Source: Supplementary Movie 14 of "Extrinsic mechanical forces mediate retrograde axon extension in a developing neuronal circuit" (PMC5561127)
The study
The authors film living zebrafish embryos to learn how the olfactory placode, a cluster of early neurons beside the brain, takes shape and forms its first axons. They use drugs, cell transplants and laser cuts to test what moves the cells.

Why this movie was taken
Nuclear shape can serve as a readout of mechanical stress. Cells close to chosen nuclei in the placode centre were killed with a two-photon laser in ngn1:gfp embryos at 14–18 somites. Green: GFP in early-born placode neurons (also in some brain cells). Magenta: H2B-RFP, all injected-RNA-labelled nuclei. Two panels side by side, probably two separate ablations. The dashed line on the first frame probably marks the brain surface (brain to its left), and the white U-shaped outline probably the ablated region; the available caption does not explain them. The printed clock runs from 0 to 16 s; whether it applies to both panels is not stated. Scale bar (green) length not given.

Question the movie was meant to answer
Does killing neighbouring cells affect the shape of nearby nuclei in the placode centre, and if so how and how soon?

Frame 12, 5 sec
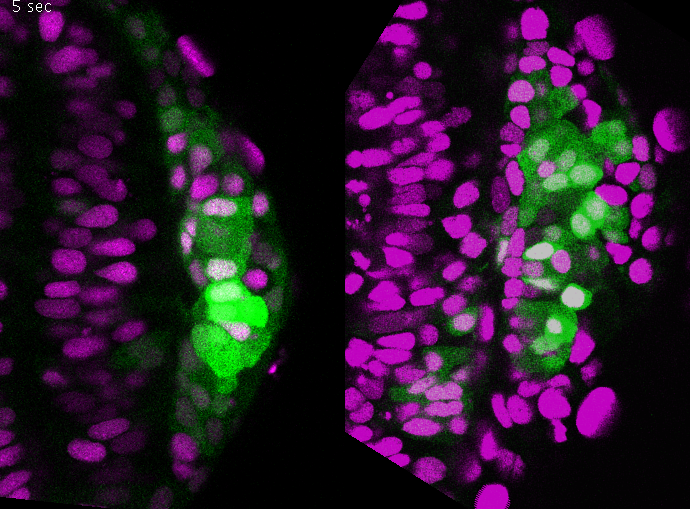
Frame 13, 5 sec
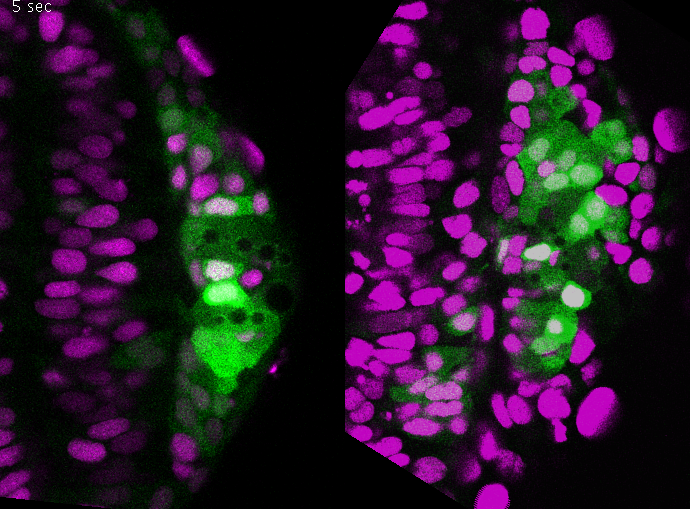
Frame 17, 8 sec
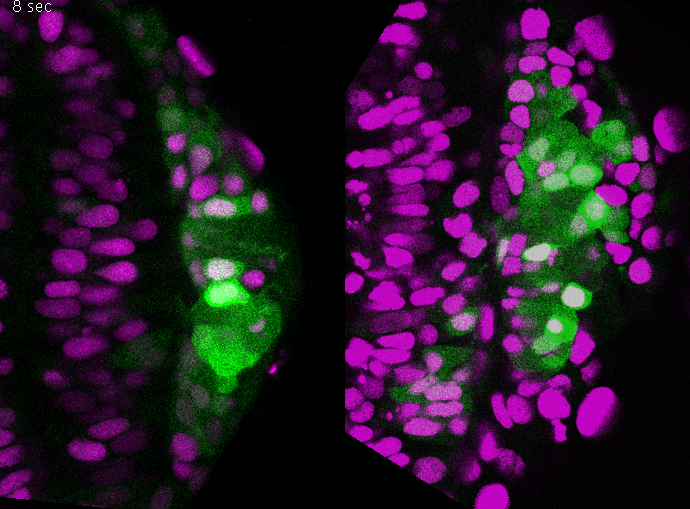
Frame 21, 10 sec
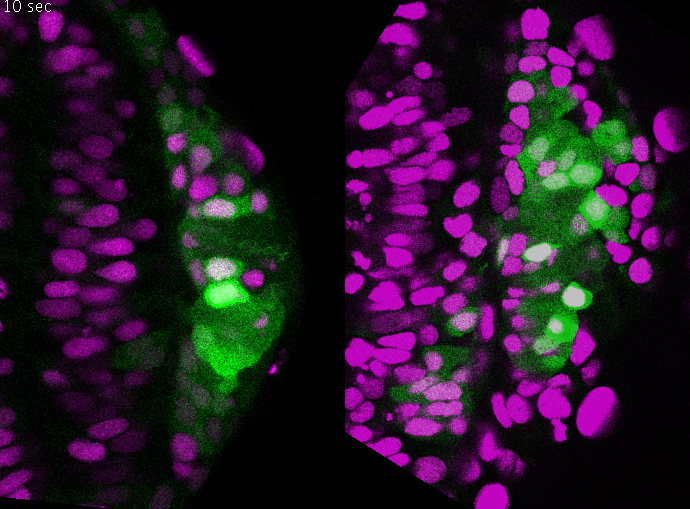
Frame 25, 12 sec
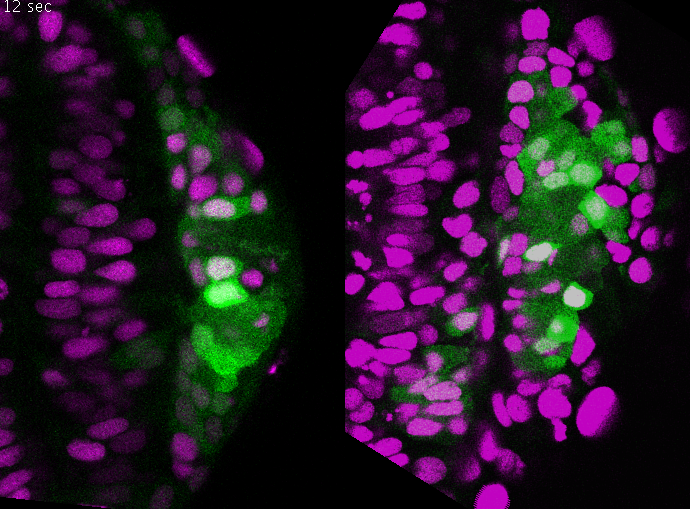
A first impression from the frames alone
Spared nuclei round over several seconds and then plateau, including one damaged on only one side. Seen: both nuclei are stable before the cut. They become shorter (brain to skin) and deeper (along the brain axis), by my notes at near-constant area, then level off. The far nucleus was not enclosed by the U, yet it relaxes as well. Known: a compressed viscoelastic nucleus should recoil when its load is removed. Inference: the load along the brain axis is passed from cell to cell, so losing one neighbour is enough to lower it. The incomplete rounding leaves room for tension toward the brain or an intrinsic shape.

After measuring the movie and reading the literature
Flattened nuclei slowly round toward a dead neighbour
In one zebrafish embryo, after a laser killed cells in the developing nose, two flattened nuclei, one of them with killed cells on only one side, became about 10 % rounder over roughly seven seconds and then stopped changing, but a third did not follow this course and the one-sided case did not repeat in the second embryo.

Not tested and not testable in this file: 3D shape, sham exposure, one-sided cuts. The one available repeat, the second embryo, went against the one-sided claim.

Neurons in the centre of the zebrafish olfactory placode have nuclei drawn out from brain to skin. The authors killed neighbours and reported that 20 of 26 such nuclei 'immediately got rounder'. The first reader saw slow rounding with a plateau, including a nucleus outside the U-shaped cut.

In the first embryo this holds for 2 of 3 flattened GFP+ nuclei measured beside the cut. Enclosed nucleus A goes from aspect ratio 1.47 to 1.34 and the far nucleus from 1.92 to 1.70, at constant section area. Three thresholds, affine fits and tight ellipses agree. Anisotropy rises for 6-7 s and is flat over the last 3 s. Of 64 other left-panel nuclei, 0 show both changes above 5 %. Part of the change is immediate: A's brain-skin shortening is complete in the first frame after the cut, and only the head-tail widening is slow.

Several results go the other way. Both nuclei drift slightly toward round before the cut. The second enclosed nucleus, B, steps at once and does not follow the slow curve. A skin-side nucleus narrows along head-tail, and another beside A widens both ways. In embryo 2 the flat nucleus beyond the cut, further away, becomes slightly flatter, and that panel has a suspected late Z shift.

What is seen is that A and the far nucleus move and widen toward the same dead flank from opposite sides, and that the far cell keeps its GFP. Loss of confinement is the best cause, at about 55 %; release of brain-skin tension, cell-autonomous rounding and tilt remain open. The paper measures highest tension on brain-skin contacts and leaves compression or pulling open. A chain of load from cell to cell is not shown: nuclei 40-80 px away do not respond on average.

The core is the paper's own result, in text, legend and review reply. Figs 8 and 9 and the Methods show no time course after killing; supplementary figure pages other than Fig. 12 were not viewed. The nearest other paper opened reads nuclear shape hours after tissue removal. What remains new is the slow course in two nuclei and one unrepeated one-sided case.

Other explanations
(1) Release of ML tension, 15 %. For: the paper measured highest tension on ML contacts; A's ML shortening is immediate, and Far's skin-side edge retracts 3.2 px. Against: Far was not cut on its ML side and its AP width grows slowly. The authors leave AP compression, ML pulling or both open.

(2) Rounding by the cell's own cortex after losing a neighbour, 15 %. For: confined to cells near the gap and gradual. Against: the paper saw no obvious cortical actin or myosin II enrichment in central cells. Not separable here.

(3) Tilt or focal shift, 12 %. For: one section; H2B gain down about 10 %; the nucleus beside Far moves -2.6,-2.7 px; Far's brain-side edge blurs slightly; slow drift before the cut. Against: constant area, mostly unchanged edge sharpness, threshold-independent change, opposite displacements across the gap.

(4) Bubble or lysate pressure, 3 %. Bubbles at f13 and a flank bulge (283 -> 293-297 px at rows 240-280) are real and fit A's brief AP dip (19.4 -> 18.4 px), but pressure should flatten the nuclei along AP.

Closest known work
Nearest: PMC5561127 (source, opened). Same experiment and the same conclusion that nuclei round when neighbours are killed (20 of 26). What is left as new is the seconds-scale course in 2 nuclei and a single one-sided nucleus.

PMC13661264 (opened in passages): zebrafish neural crest; removing somite mesoderm by laser reduces nuclear deformation. Same idea, read hours later in migrating cells, not as recoil.

PMC11666240 (opened in passages): same group, basement membrane; no nuclear-shape test after killing in the passages seen.

PMC12807876 (not opened): nuclear membrane mechanotransduction; a lead only.

Searches in checks covered titles and abstracts of open papers only.

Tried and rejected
Automatic fit of embryo 2's flat nucleus: its label is oblique and merges shapes (solidity 0.85), so it was replaced by a hand ellipse, which gives slight flattening. Segmentation of embryo 2's spared nucleus merged neighbours, and its affine fit failed (r2 0.47); a combined red/green threshold was used. A smooth decay with distance from the U was not found: 15-40 px is mixed, +0.032, SD 0.070. Single-exponential times (Far 10.2+-2.4 s, A 6.4+-1.2 s) are not used as the headline because they do not model the plateau. Frame 1 is a title card; frame 2 has overlays and is left out of affine fits. The laser pause between frames 12 and 13 is unknown, so times count from frame 13.

